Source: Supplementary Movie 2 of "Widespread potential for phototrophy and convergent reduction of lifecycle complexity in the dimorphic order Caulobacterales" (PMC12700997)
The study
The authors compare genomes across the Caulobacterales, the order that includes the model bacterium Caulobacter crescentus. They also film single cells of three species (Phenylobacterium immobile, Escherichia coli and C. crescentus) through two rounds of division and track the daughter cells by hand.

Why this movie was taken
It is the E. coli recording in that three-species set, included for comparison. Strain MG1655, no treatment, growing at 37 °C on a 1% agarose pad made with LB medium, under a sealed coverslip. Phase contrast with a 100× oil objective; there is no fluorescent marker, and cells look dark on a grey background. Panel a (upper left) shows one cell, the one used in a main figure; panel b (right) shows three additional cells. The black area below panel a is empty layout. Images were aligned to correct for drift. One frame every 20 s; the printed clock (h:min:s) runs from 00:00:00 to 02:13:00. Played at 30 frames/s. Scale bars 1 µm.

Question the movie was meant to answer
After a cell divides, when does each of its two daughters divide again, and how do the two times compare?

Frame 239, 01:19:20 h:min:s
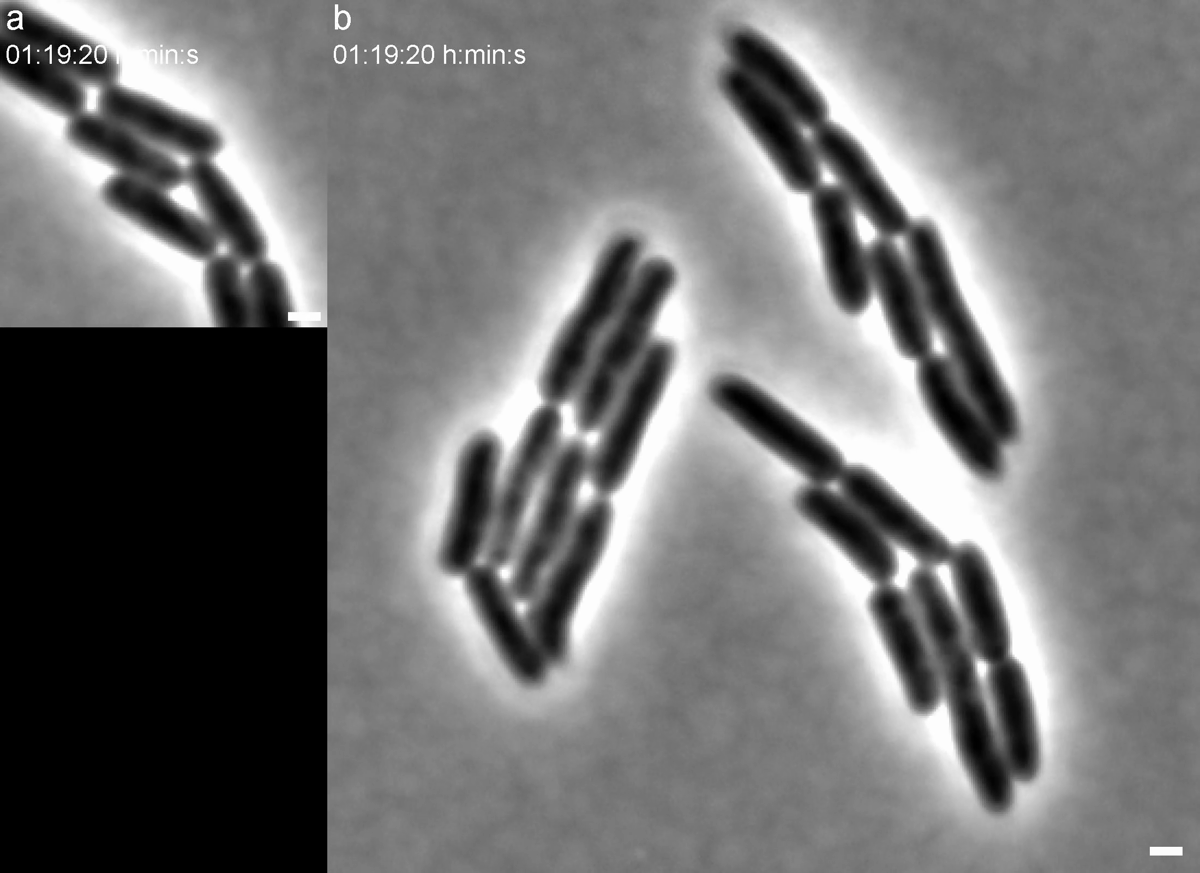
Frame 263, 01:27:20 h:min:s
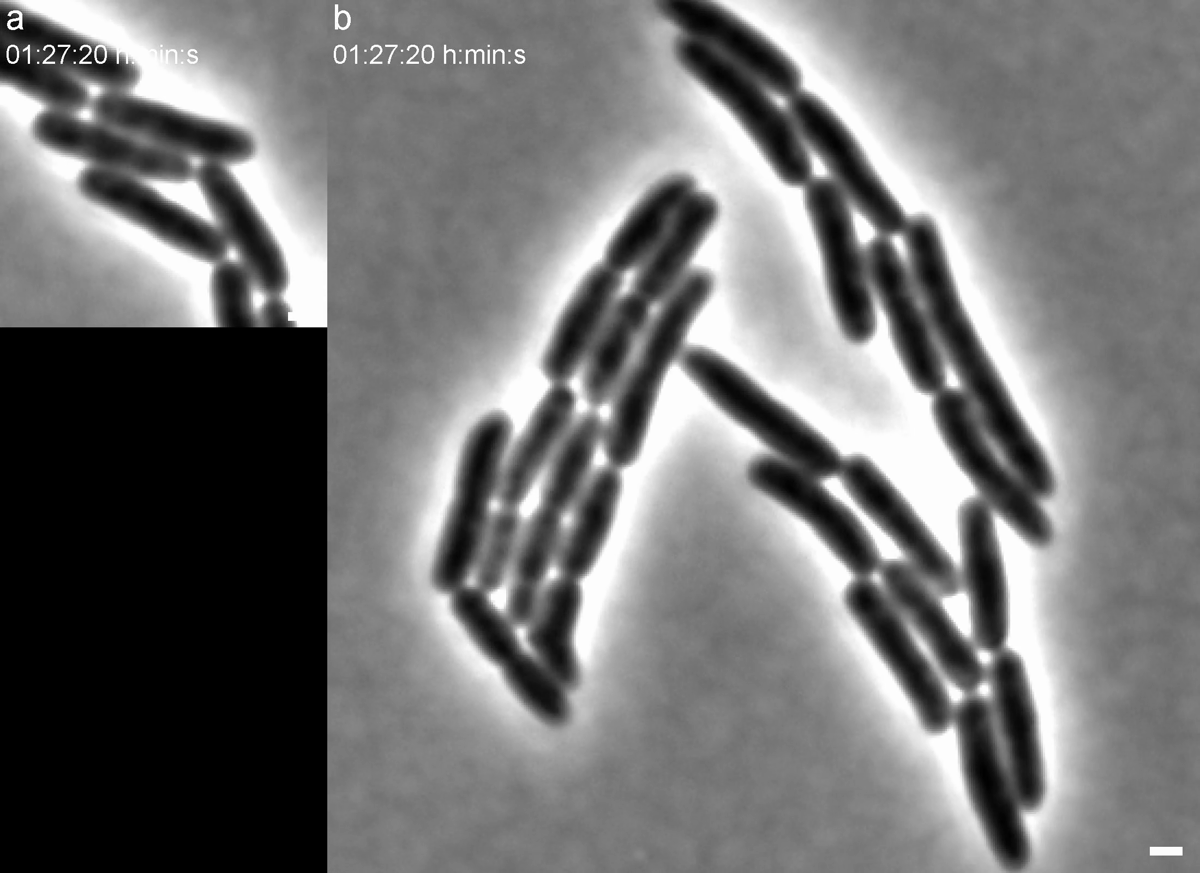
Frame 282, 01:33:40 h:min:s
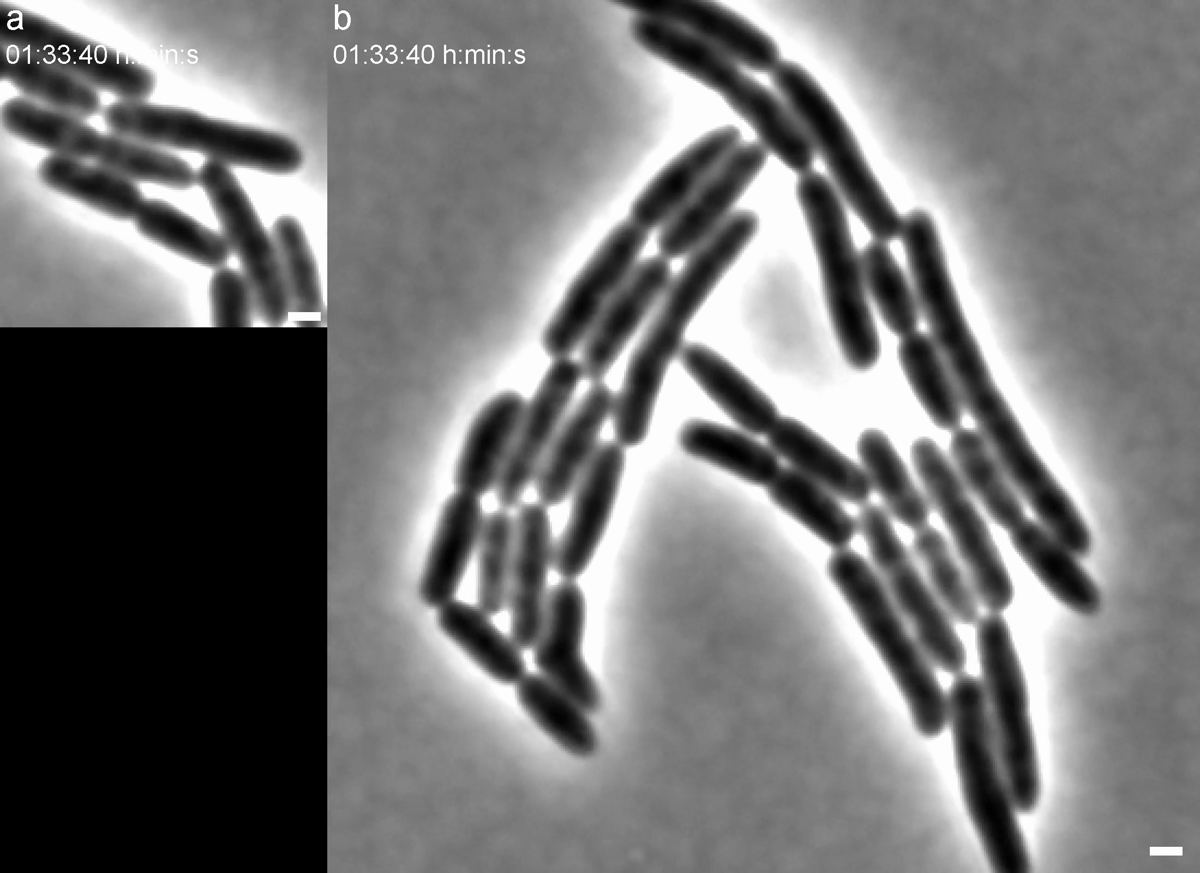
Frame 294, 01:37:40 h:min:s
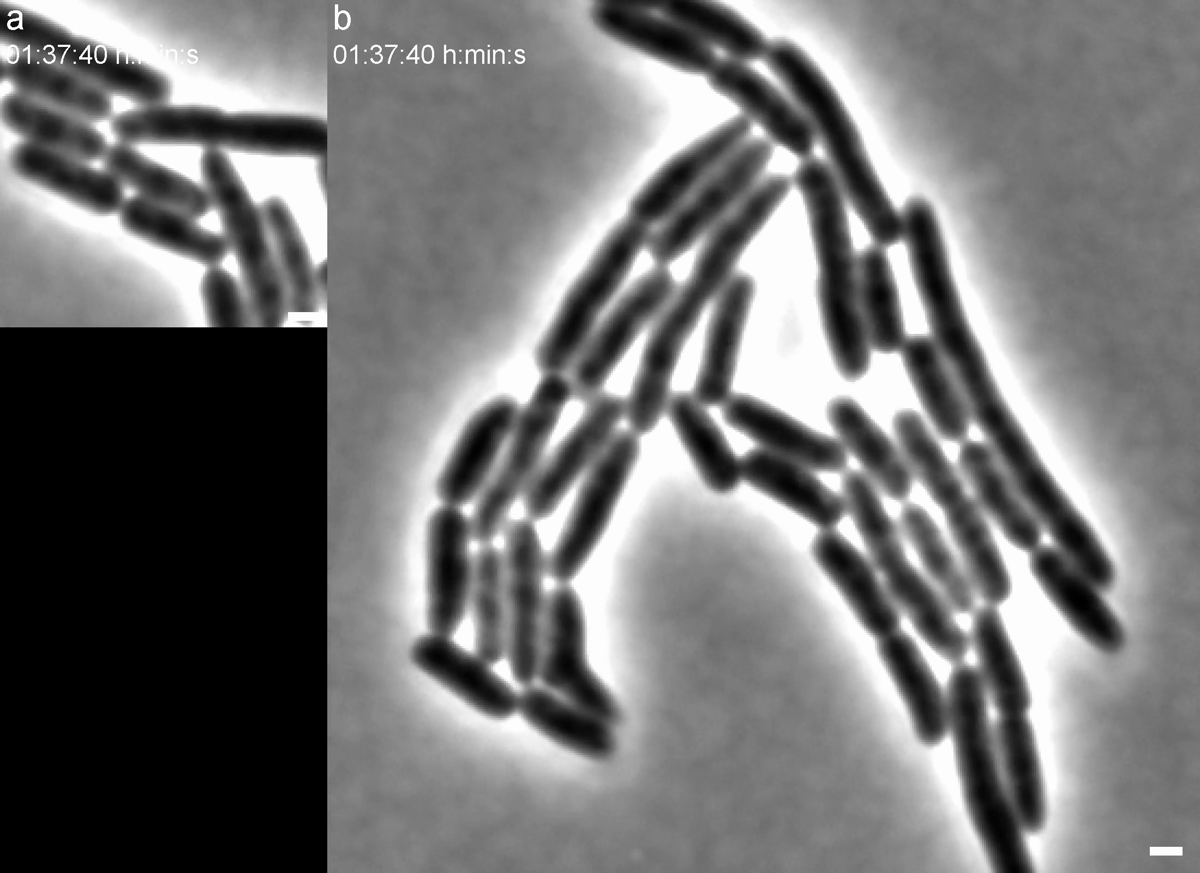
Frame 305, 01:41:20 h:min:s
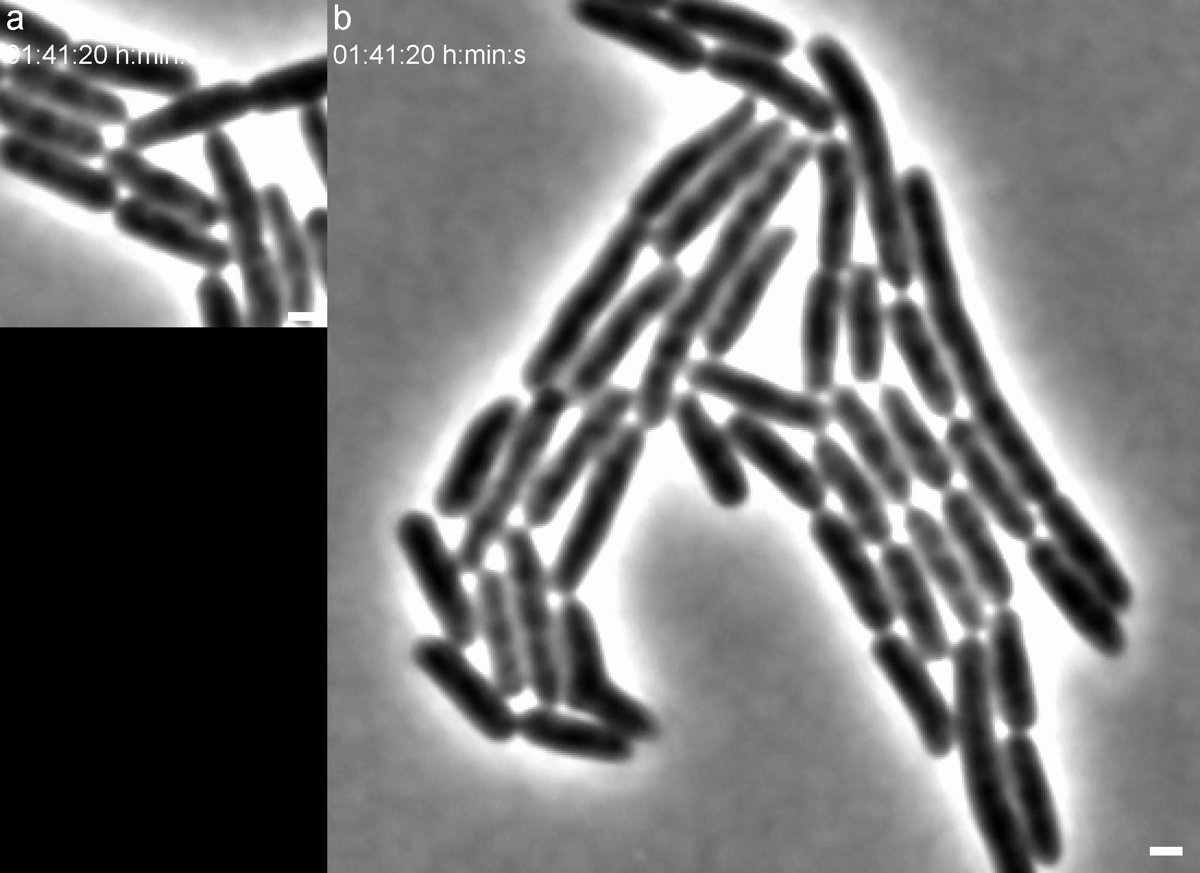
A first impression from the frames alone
A wild-type filament resumes division by cutting near-normal pieces from both ends, leaving a long undivided middle. Seen: this cell grows from about 7 to about 15 µm while its neighbours divide. It then sheds about 4.4 µm at one end (cleft at 01:41:20) and a similar piece at the other (waist near 01:52, deep by 01:56:40). About 14 µm stays uncut and regrows to at least 17-18 µm by 02:05 with no clear third cut. Known: E. coli filaments usually have several potential division sites between segregated nucleoids. Inference: the sites are used one at a time, poles first, so septal capacity is limiting or the central sites stay blocked by unsegregated DNA. The cuts do not restore normal size because elongation replaces what they remove. The cell is untreated, which makes this a natural test of site choice.

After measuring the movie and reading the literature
An overlong E. coli cell divides at quarter-points
One untreated E. coli cell skipped a division, grew several times too long, and then cut itself about a quarter of its length from an end three times in a row, at alternating ends and not in the middle, which resembles how stressed E. coli filaments are already known to divide.

The biology is one cell, and its cause is untested: the film carries no division, Min, DNA or damage marker. The first reader was right about the cell and its first two cuts, missed a third, and proposed a cause that the film cannot single out.

The cell is born at about 61.7 min. Its sister divides at mid-cell 15 min later; this cell does not. It elongates with a doubling time of about 20 min to 14.5 µm. It was the only long object among 28 and 35 segmented in two frames. Its first septum closes at about 102 min, 11.0 µm along 14.9 µm. About 13 min later the other end sheds about 4 µm. The middle regrows to 17.9 µm by frame 370. From frame 392 a third waist forms at the lower end. Its material point was unpinched until then; brightness there rises from 34 to 77 by the last frame, while the quarter and centre points of the same piece stay flat. It is nearly but not certainly closed. The lower pole is out of view, so the length, about 24.5 µm, is extrapolated from internal texture, a method checked only on the visible part.

Three of three cuts thus lie at about 0.74, 0.24 and 0.75 of the current length. Quarter-points are a simple outcome if normal site selection continues in a longer cell; that is inference. The long middle then needs no special block. Against certainty: a fixed distance of 4-6 µm from a pole fits almost as well, and published filaments also use the half position, unused here. Limited septal capacity or unsegregated DNA could contribute. I tested an early idea, a stalled central septum: the faint pale spot there falls within the cell's ordinary range, and its outer edge is barely notched.

Figure 3 and the searched text and supplements do not report this; the authors tracked only first daughter pairs and measured constriction sites on snapshots. The other two films are other species and showed no filament in sampled frames.

The behaviour is known. In uropathogenic E. coli filaments most first divisions are off-centre, cells of about 5 µm leave near both ends every 15-21 min, and rings prefer 1/4, 1/2 or 3/4. Antibiotic-treated filaments bud at tips. What remains new is a single spontaneous, untreated MG1655 example: a clean illustration, not a rule.

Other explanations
Not all exclusive.
1. Limited septal capacity, one site at a time (first reader): about 15% as main cause. For: gaps of about 13 and 17 min, never two open septa. Against: normal closing speed, and capacity alone does not choose positions. FtsZ level not measured.
2. Centre blocked by unsegregated or damaged DNA, such as spontaneous SOS: about 20% as main cause, possibly contributing. For: the central division was skipped and the centre never cut; drug-treated filaments bud at tips. Against: elongation is normal, though filaments in SOS can also elongate, so this is weak. No DNA label.
3. Early central septum that stalled: about 4%. For: a pale spot for about 39 min. Against: brightness within the non-septal range; outer notch only 0.01-0.04 µm below the nearer flank or absent.
4. Chain of cells with hidden central septa: about 7%. Against: no cleft through the end, while the three other sites opened within minutes. No membrane dye.
5. Tracking error: under 3%; cut 3 stays on its predicted material point to within 0.1 µm in frames 392-400.

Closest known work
Nearest: PMC9233674 (opened), uropathogenic E. coli filaments after infection. Same: with labelled FtsZ about 75% of first divisions are away from mid-cell; cells pinch off near both ends; mean pieces 4.7-5.1 µm; mean gaps 15-21 min; rings prefer 1/4, 1/2 or 3/4 in mostly 8-40 µm filaments; some FtsZ rings dissolve undivided. Differs: pathogenic strain, infection, usually longer filaments, labelled divisome; several rings active at once.
PMC9839882 (passages): plasmid-free E. coli under antibiotic bud repeatedly at filament tips, one division per 60-120 min. Differs: drug present, slower.
PMC5061873 (passages): FtsZ-depleted filaments regain all potential sites and divide to normal length. Differs: depletion; no cut order in the passages read.
Wehrens 2018, Current Biology, on size laws and ring dynamics in filaments, is cited by PMC9233674; searched for, not found, not opened. From memory it gives length-dependent site fractions: a lead only, and possibly closer than any paper opened.
Left as new: one spontaneous, untreated MG1655 example with three ordered cuts at 20 s resolution.

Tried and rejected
Whole width at a fixed threshold saturated where neighbours touch; outer-edge half-width used. Stalled central septum: an early idea of mine, came out against. Cut 3 as the old cleft of cut 1 returning to view: that cleft lies about 6 µm beyond by extrapolation, and the new waist arises from unpinched wall at a fixed material point. First tracking of cut 3 by brightest point jumped by over 1 µm before frame 396, so its onset is taken from a check. Length from two pale spots by hand was inconsistent (about 20 and 25 µm); replaced by texture stretching, whose lowest step correlation was 0.75-0.91.

